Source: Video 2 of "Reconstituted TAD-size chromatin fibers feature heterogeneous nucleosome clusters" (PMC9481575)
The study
The authors rebuild chromatin in vitro by salt dialysis of DNA with recombinant human histone octamers, and examine single long fibers by fluorescence, electron and atomic force microscopy and by magnetic tweezers.

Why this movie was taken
It is one of four movies comparing two octamer loadings (HO:DNA 0.5 and 1.0, where 1.0 means one octamer per 197 bp) in two channel sizes. This one is lambda-phage DNA (about 48.5 kbp) at HO:DNA 1.0 in the 60-nm channel (cross-section 50 × 70 nm), which confines the fiber to nearly one dimension. There are no cells. The DNA is stained with YOYO-1, so brightness reports the local amount of DNA; histones are not labelled. The image is the black horizontal strip; the white areas and tick marks are plot margins. Recorded at 2.5 frames/s according to the methods; no clock is printed. Scale bar 2 µm.

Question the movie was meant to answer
How is DNA density distributed along a confined chromatin fiber, and does that distribution change over time?

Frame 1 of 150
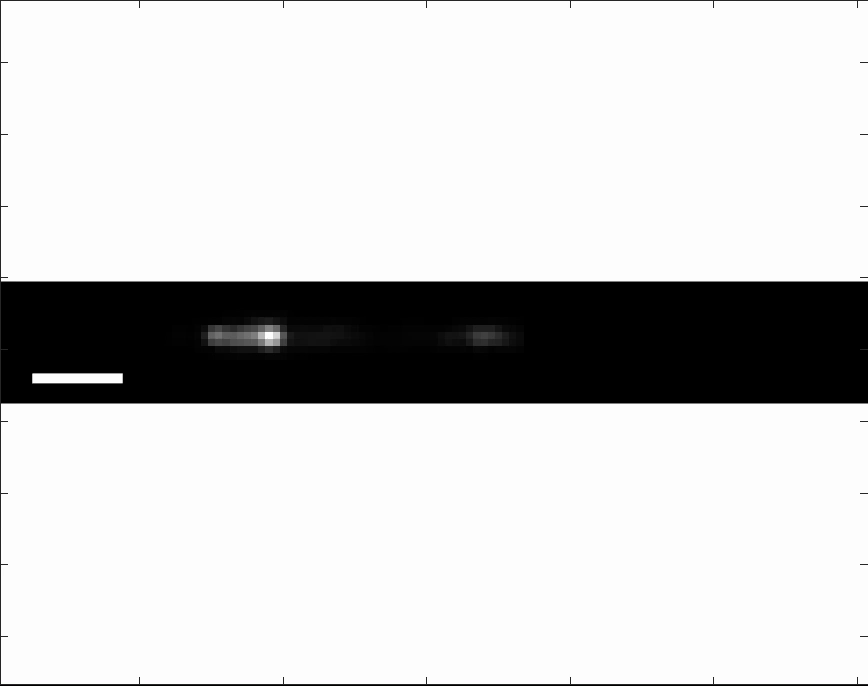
The system is a single lambda DNA molecule wrapped on histone octamers and threaded into a channel barely wider than a few nucleosomes. At the stated loading it could carry about 246 octamers, each known to wrap some 147 bp and joined to the next by a short linker. Attraction between nucleosomes, largely through histone tails and neighbouring DNA, can fold such a fiber, while the narrow walls force it to lie along the channel and thermal motion keeps jostling its segments. Because the walls prevent coiling into a ball, YOYO-1 intensity along the channel approximates DNA per unit length. In permeabilized nuclei, however, YOYO-1 staining rose as histones were removed (PMC6867626), so DNA between nucleosomes may weigh more in the signal. The movie tests whether that profile is even and whether it holds over time.

At the start the DNA is packed very unevenly. Most of it sits in a dense stretch about 2 µm long near one end, with its strongest focus at the inner edge; a weaker compact focus lies almost 5 µm away. Faint signal between them suggests one continuous fiber with a thin, extended connecting segment. The whole spans about 7 µm, against roughly 16.5 µm for bare, unstained lambda DNA. The dense regions could be clustered nucleosomes, but with histones unlabelled, a hairpin fold or a nucleosome-poor stretch that binds more dye could look the same, and one frame cannot show whether they are stable.

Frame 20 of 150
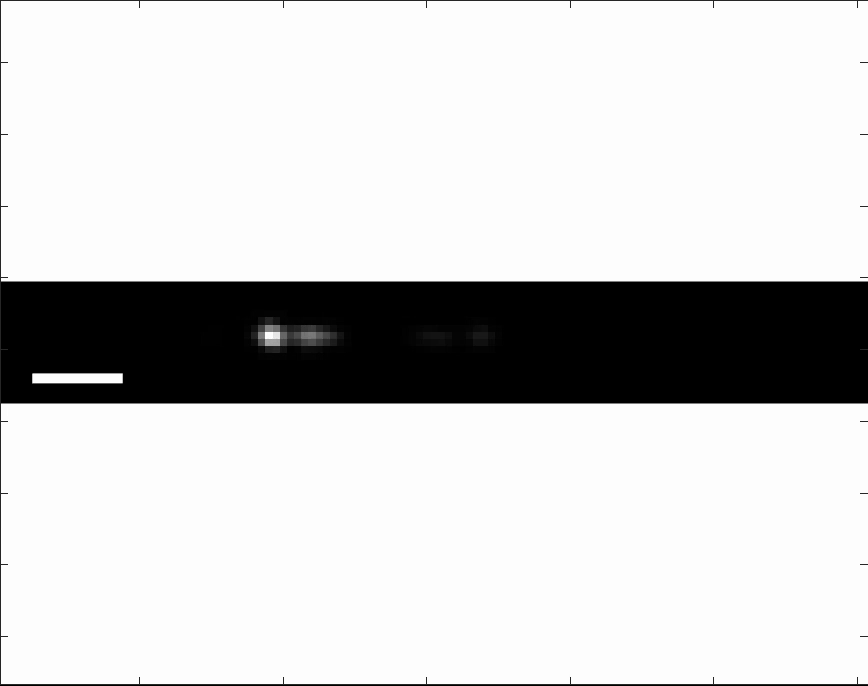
The fiber keeps a compact region in place while the DNA on either side shifts, and for a moment most of its DNA gathers elsewhere. That focus stays at essentially the same point throughout these 7.6 s and is nearly always the brightest. The roughly 2-µm dense stretch on its outer side had largely gone by about 1.2 s, so it was a transient arrangement. From about 3.6 s DNA built up 3–5 µm inward; at 5.6–6.0 s one inner stretch about 1.3 µm long held more than 70% of the detectable signal and outshone the focus. By 6.4 s the focus dominated again, and a secondary region now lies within about 1 µm, with only weak signal farther out.

Thermal motion probably drives this, sliding segments along the channel and forming or releasing folds and loose contacts between nucleosomes; no unwrapping is required. Individual nucleosome stacking contacts last only milliseconds to hundreds of milliseconds in other reconstituted fibers (PMC5770380), so a focus fixed for seconds implies many shared contacts or, more simply, attachment to the wall. A weak focus recurs about 4.7 µm away, perhaps marking a second sticking site. Signal between foci often drops below detection, so a single continuous fiber remains an inference.

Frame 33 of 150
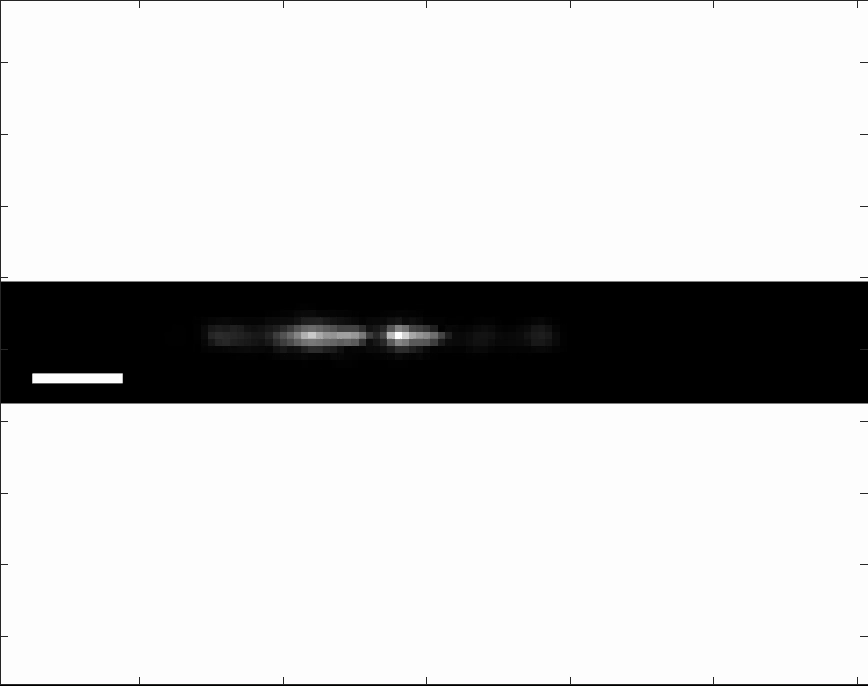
The fiber now loses the compact region that had seemed fixed, and its DNA spreads among several sites. For about 1.6 s that focus stayed brightest at its old place; then a site about 0.8 µm inward briefly overtook it, and by 2.8 s it was brightest again. DNA then built up about 1 µm farther out, at 3.6–4.0 s, so the outer dense stretch that vanished early can re-form. This reversed within 0.4 s, and in the final 0.8 s a rapid rearrangement left a broad dense stretch centred nearly 1 µm inward and a bright focus almost 3 µm inward, with no separate focus at the old site.

This weakens my earlier suggestion of lasting wall attachment; at most the contact was temporary. Reversible, weak contacts between nucleosomes, or folds that slide and open under thermal motion, could also explain it. The detectable fiber now spans nearly 8 µm versus about 5 µm before, but it reached a similar length briefly earlier, so this is fluctuation rather than steady unfolding. Faint segments may also drop out because each frame's contrast is scaled to its own peak.

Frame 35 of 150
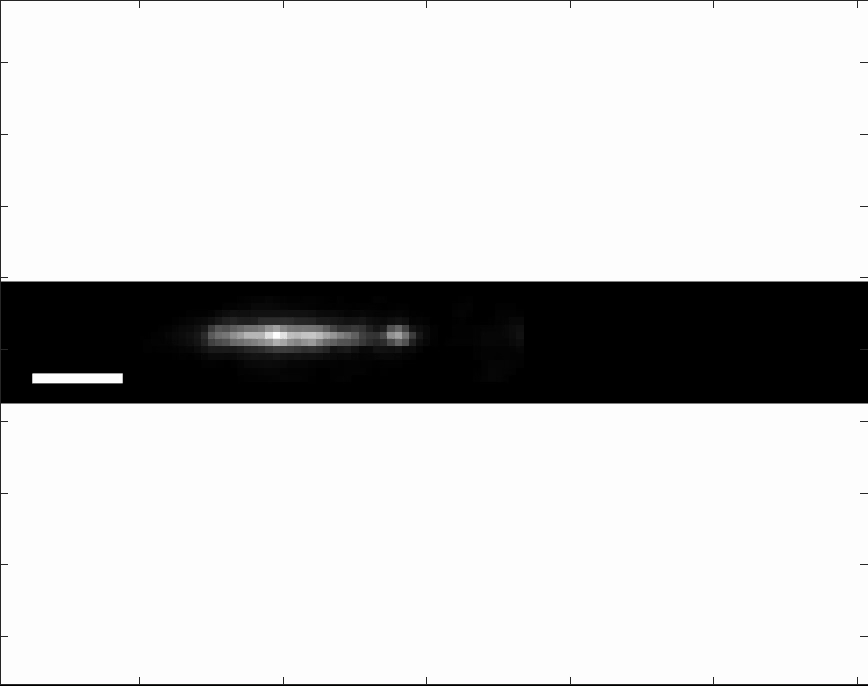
The fiber gathers most of its visible DNA into one long stretch over these 0.8 s, with the densest point moving outward in two jumps. First the DNA split into smaller clumps, and the densest lay about 1.1 µm outward of the inner focus that had dominated. Within the next 0.4 s these gave way to a nearly continuous stretch about 3.5 µm long, its peak about 1.6 µm farther outward. Because the peak can jump between clumps, this need not mean that one nucleosome cluster travelled. More likely, thermal motion let folds slide and loose contacts re-form. The later image is also softer across the channel, so part of the smoothing is blur.

The peak is now within roughly 0.2 µm of the old site, so a weak, reversible wall contact there remains possible, though chance return would also fit. The inner focus held its position throughout but became smaller and relatively weaker, as if it released DNA while staying locally held. The clearly detectable fiber shortened from nearly 8 to about 5 µm; faint off-axis haze beyond it is probably background, so a thin extended end could still be there.

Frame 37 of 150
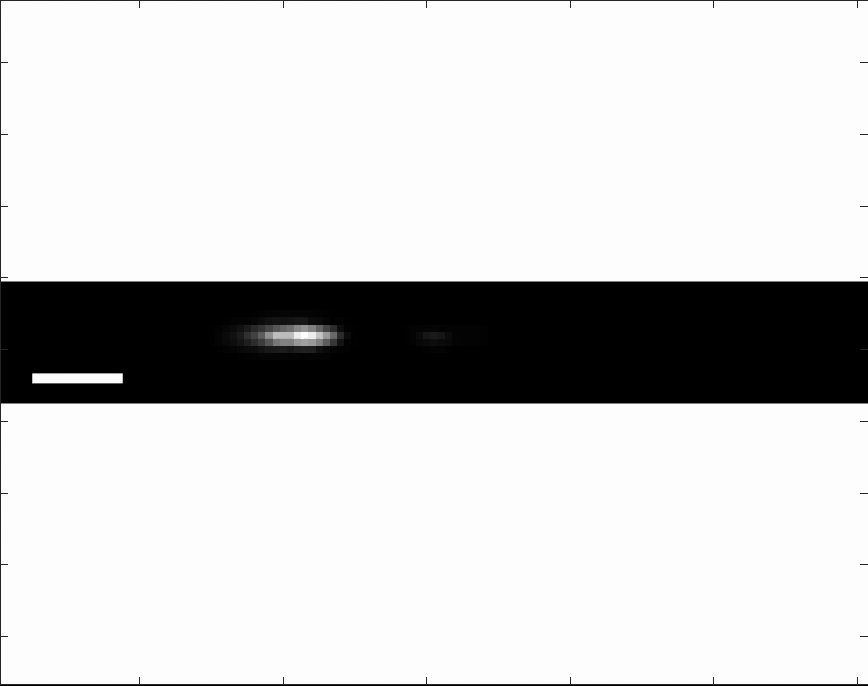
The fiber draws most of its visible DNA into a shorter, denser domain, while little is left in the segment farther inward. In the first 0.4 s the peak stayed close to the old site, but DNA density fell along the outer arm and the inner focus dwindled almost to background. Over the next 0.4 s the peak shifted about 0.6 µm inward, leaving a dense stretch of about 2 µm, down from 3.5 µm, with a steep inner edge.

Thermal motion probably slid both arms toward the middle, where a fold or clustering of nucleosomes through weak contacts could hold them briefly; the speed and earlier reversals argue against new wrapping. A faint focus now lies about 0.8 µm inward of the previous inner one, so my suggestion that the inner focus was locally held looks weaker, whether it slid or re-formed. The gap between may still contain thin DNA, since contrast scaled to a brighter peak would hide it.

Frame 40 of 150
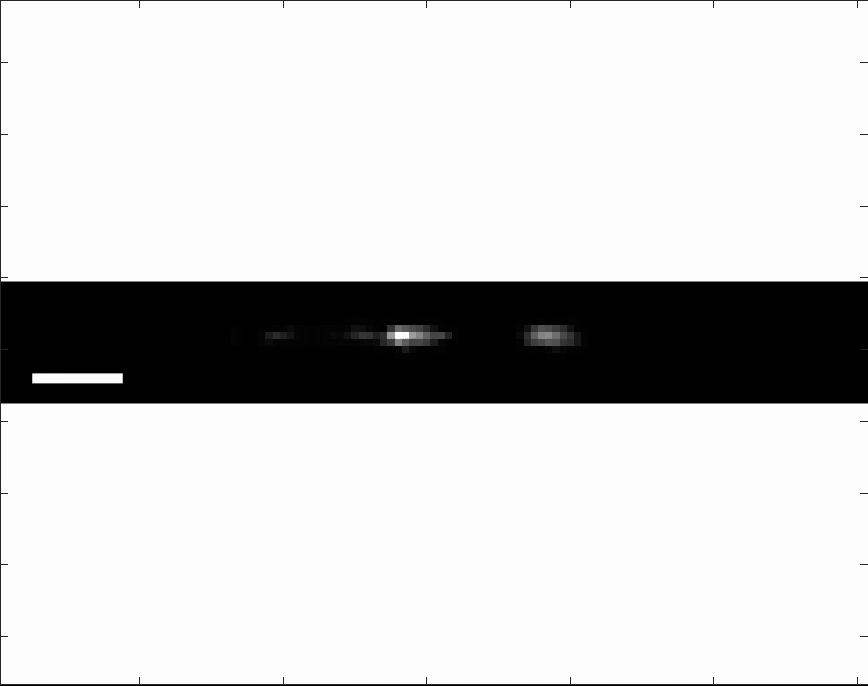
The fiber holds its dense domain for most of this interval, then abruptly opens out and shifts its DNA inward. For 0.8 s the domain stayed within about 0.1 µm of its position while its outer arm faded, leaving about 1.7 µm. DNA then became visible farther inward as two small foci, about 2 and 3 µm from the peak. Within the last 0.4 s the domain dispersed; the densest DNA now lies almost exactly where the nearer small focus was, and another clump sits about 3.2 µm beyond it. The detectable span grew from about 4 to 7 µm.

The brief hold followed by sudden release fits loose nucleosome contacts or a fold letting go. Diffusion of the whole fiber over 2 µm in 0.4 s seems too fast, so internal redistribution is likelier, though a pulse of flow along the channel cannot be excluded. A weak trace at the old site modestly supports transient sticking there.

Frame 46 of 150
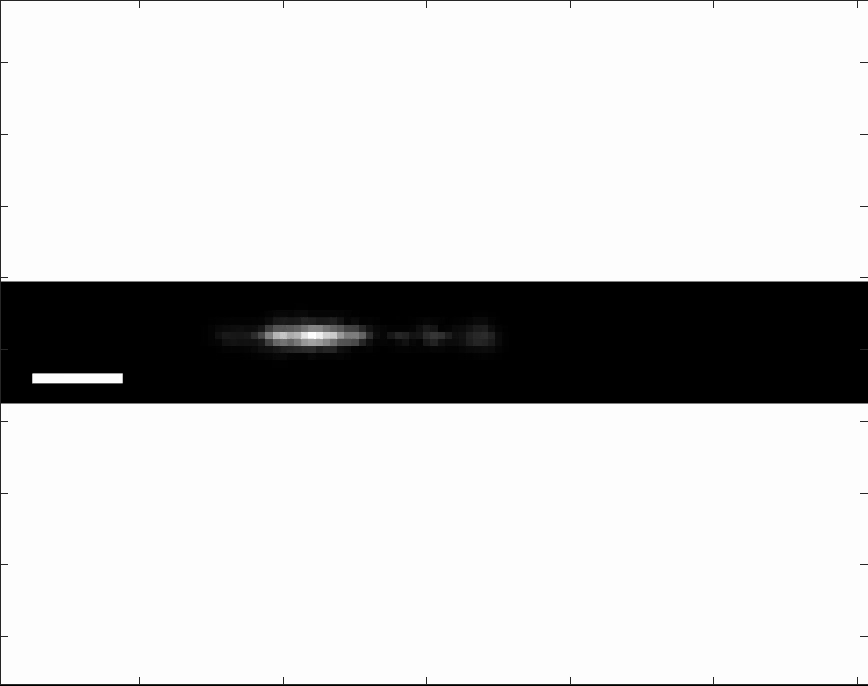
The fiber packs its DNA inward, holds it there briefly, then throws most of it back outward. Within 0.8 s the densest focus formed about 1.7 µm farther inward and stayed within roughly 0.1 µm for another 0.8 s, while the innermost clump kept nearly the same place but weakened and the outer segments faded. In the next 0.4 s the DNA opened into a string of about six foci over 5–6 µm. These then merged into a dense stretch of about 2.5 µm, its peak some 3.6 µm outward of the held focus, leaving only weak foci inward.

The string probably shows loosely clustered nucleosomes or small folds separating and then regrouping, with no need for histone loss. The inner edge also jumped outward, so some whole-fiber sliding or flow is possible. Yet all six foci lie within about 0.2 µm of positions that carried foci earlier, which a freely sliding fiber would not be expected to reproduce; DNA more likely collects at preferred places along the channel, as weak wall contacts or small irregularities would cause. The dense stretch is back almost where the domain sat before its release, which fits the same idea.

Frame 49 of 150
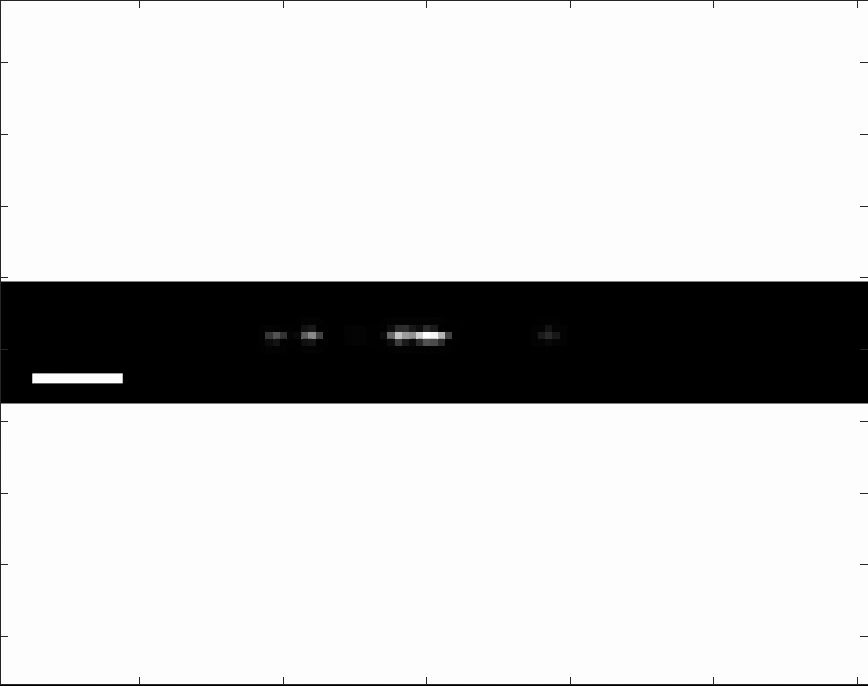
The fiber shifts most of its visible DNA from the outer domain to an inner focus about 2.6 µm away, while both sites stay nearly fixed. In the first 0.4 s the outer domain kept its peak but lost density on its inner side. By 0.8 s it had shortened to about 1.5 µm and the inner focus nearly matched it in brightness. In the final 0.4 s the outer domain split into two small foci, the inner one became dominant as a close pair, and a weak focus appeared another 2.6 µm inward.

This looks like exchange between local clusters: nucleosome contacts or folds probably loosened at one site and slack slid through the thin connector to be gathered at the other. The nearly unmoved foci argue against whole-fiber sliding or flow in this interval, which I had favoured for the preceding jump. They could be held by weak wall contacts, though the hold is short. Rescaled contrast may exaggerate the swap, so absolute DNA amounts stay uncertain.

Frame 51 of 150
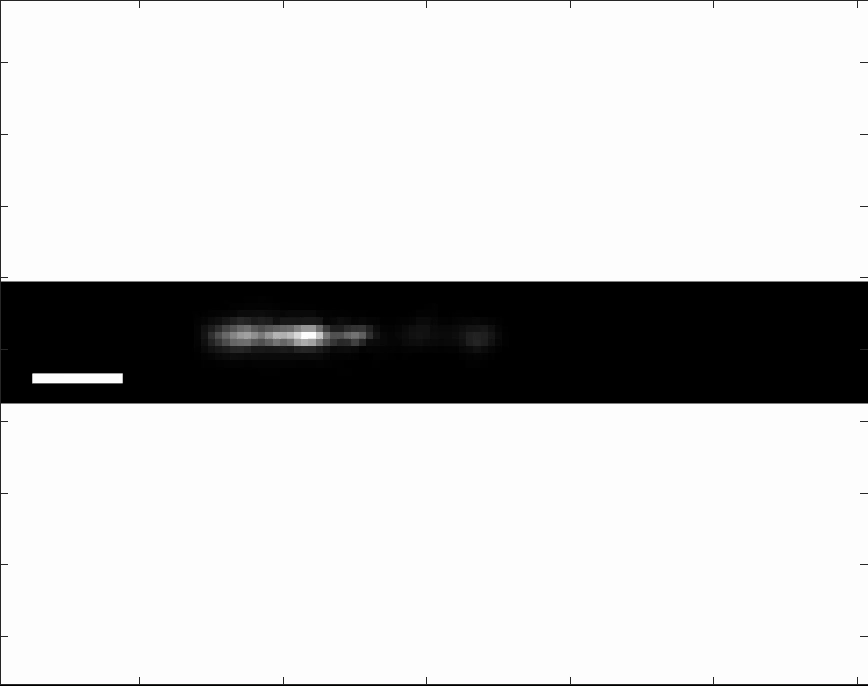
The fiber reverses the last exchange, returning DNA to the outer domain, and then spreads its dense part farther toward the outer end. In the first 0.4 s the peak moved about 3.4 µm outward, yet the inner pair and the outer sites stayed within about 0.2 µm; the gap between them also regained a focus. That supports slack passing between local folds or loose nucleosome clusters, and its quick reversal argues against lasting histone changes.

Over the next 0.4 s the DNA formed a dense stretch about 3.7 µm long. Its outer edge advanced roughly 0.8 µm and the faint inner end retreated about 1.1 µm in the same direction, so the span stayed near 6.5 µm. This could be the whole fiber sliding, but the density profile matches the previous one equally well with no shift or with a shift of about 1 µm, and a focus persists 1.8 µm inward of the old site. Local redistribution therefore explains it as well as sliding or flow. The wider, softer halo is probably blur or contrast rescaling, since the channel forbids such lateral swelling.

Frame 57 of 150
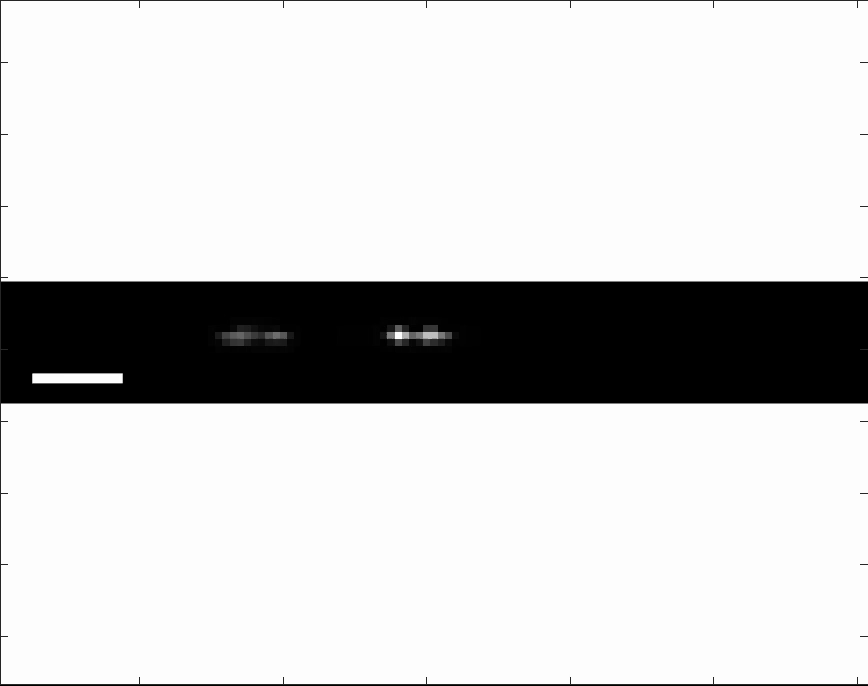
The fiber separates into two compact domains joined by a stretch too thin to detect, then shifts much of its visible DNA from the outer domain to the inner one. In the first 0.4 s the dense outer stretch resolved into two foci about 1.5 µm apart; over the next 0.8 s the inner part of that stretch faded, leaving a wide gap. For another 0.8 s both domains nearly kept their places while the inner one grew into a close pair. In the final 0.4 s that pair became dominant, with foci moving no more than about 0.3 µm.

This repeats the earlier exchange and again favours slack passing through a connector between loose nucleosome clusters or folds, rather than whole-fiber sliding, which did not visibly continue. A slow build-up before a quick switch suggests the outer folds gave way, but rescaled contrast may exaggerate it. A weak focus farther inward reappeared at its former position before vanishing, perhaps marking the fiber's end.

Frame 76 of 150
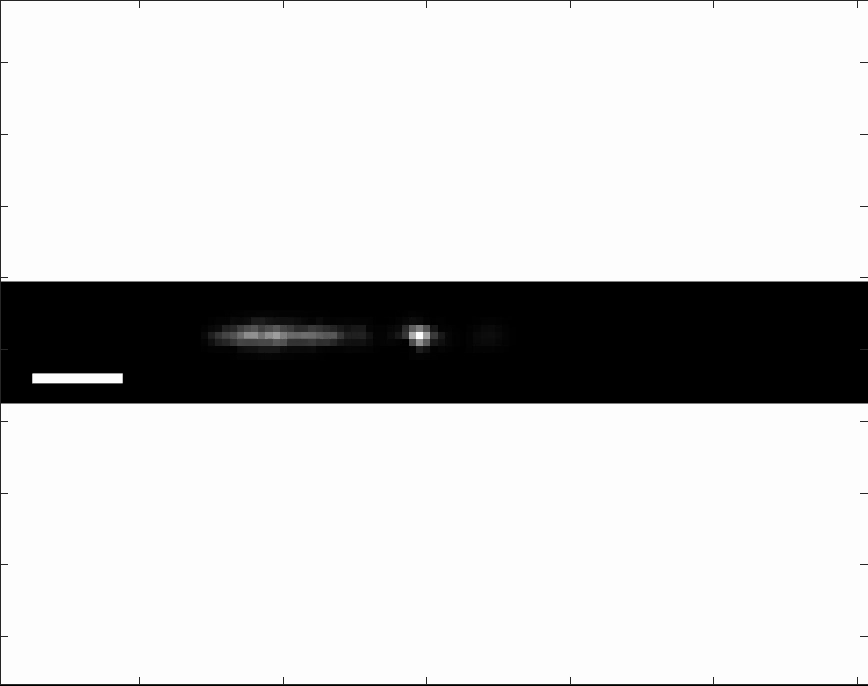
The fiber keeps exchanging DNA between an outer and an inner domain, ending with an extended outer stretch and one compact inner focus. At 0.4–0.8 s the outer domain vanished altogether and essentially all detectable DNA sat in one inner stretch about 1.2 µm long. By 1.2 s the outer domain was back and a third clump had appeared about 1 µm beyond the inner pair. By 2.4 s the inner sites were faint and most visible DNA sat in one outer focus. That focus stayed within about 0.1 µm until 5.2 s, while the inner site brightened again and the stretch broke into small foci. Over the last 1.2 s the inner focus held still as the outer DNA lengthened by only about 0.7 µm, to roughly 3.5 µm, mainly by moving its outer edge outward.

The return of outer foci near their former places right after the complete emptying means something fixed in the channel, probably weak wall contact or a small irregularity, helps to gather DNA there. An inner focus also re-forms within roughly 0.4 µm of one place. The outer stretch probably loosened through thermal motion, although rescaled contrast could hide a thin outer arm and make its growth look larger. The still inner focus argues against whole-fiber flow during that final lengthening.

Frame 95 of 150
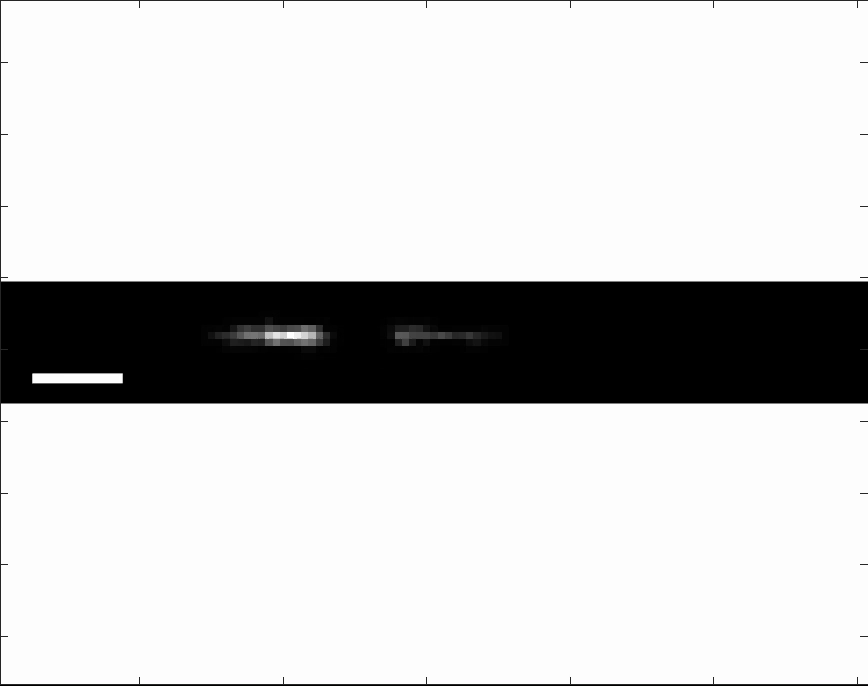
The fiber passes DNA from its outer domain inward and back again, reusing nearly the same sites. By 1.2 s its visible DNA was confined to an inner stretch of about 2 µm; outer DNA reappeared from about 2.8 s and formed two small foci by 3.6 s, while the inner peak stayed about 1.4 µm inward of the former inner focus. At 4.0 s dominance switched within one 0.4-s step, the inner peak emptying as the outer domain became dense again. By 5.2 s a strong focus sat about 6 µm inward of the outer one, at a distance where DNA had also gathered at about 16 s. That focus had gone by 6.0 s, and the outer domain now dominates, with a faint inner stretch across a gap.

Several foci recur within about 0.2 µm, which strengthens the case for weak, reversible holding at wall contacts or channel irregularities; fixed order within the fiber alone would not pin them if the whole fiber slid freely. Thermal motion probably passes slack between these sites through loose nucleosome contacts or folds. The apparent loss of the outer arm may be contrast rescaling, and no histone loss is needed.

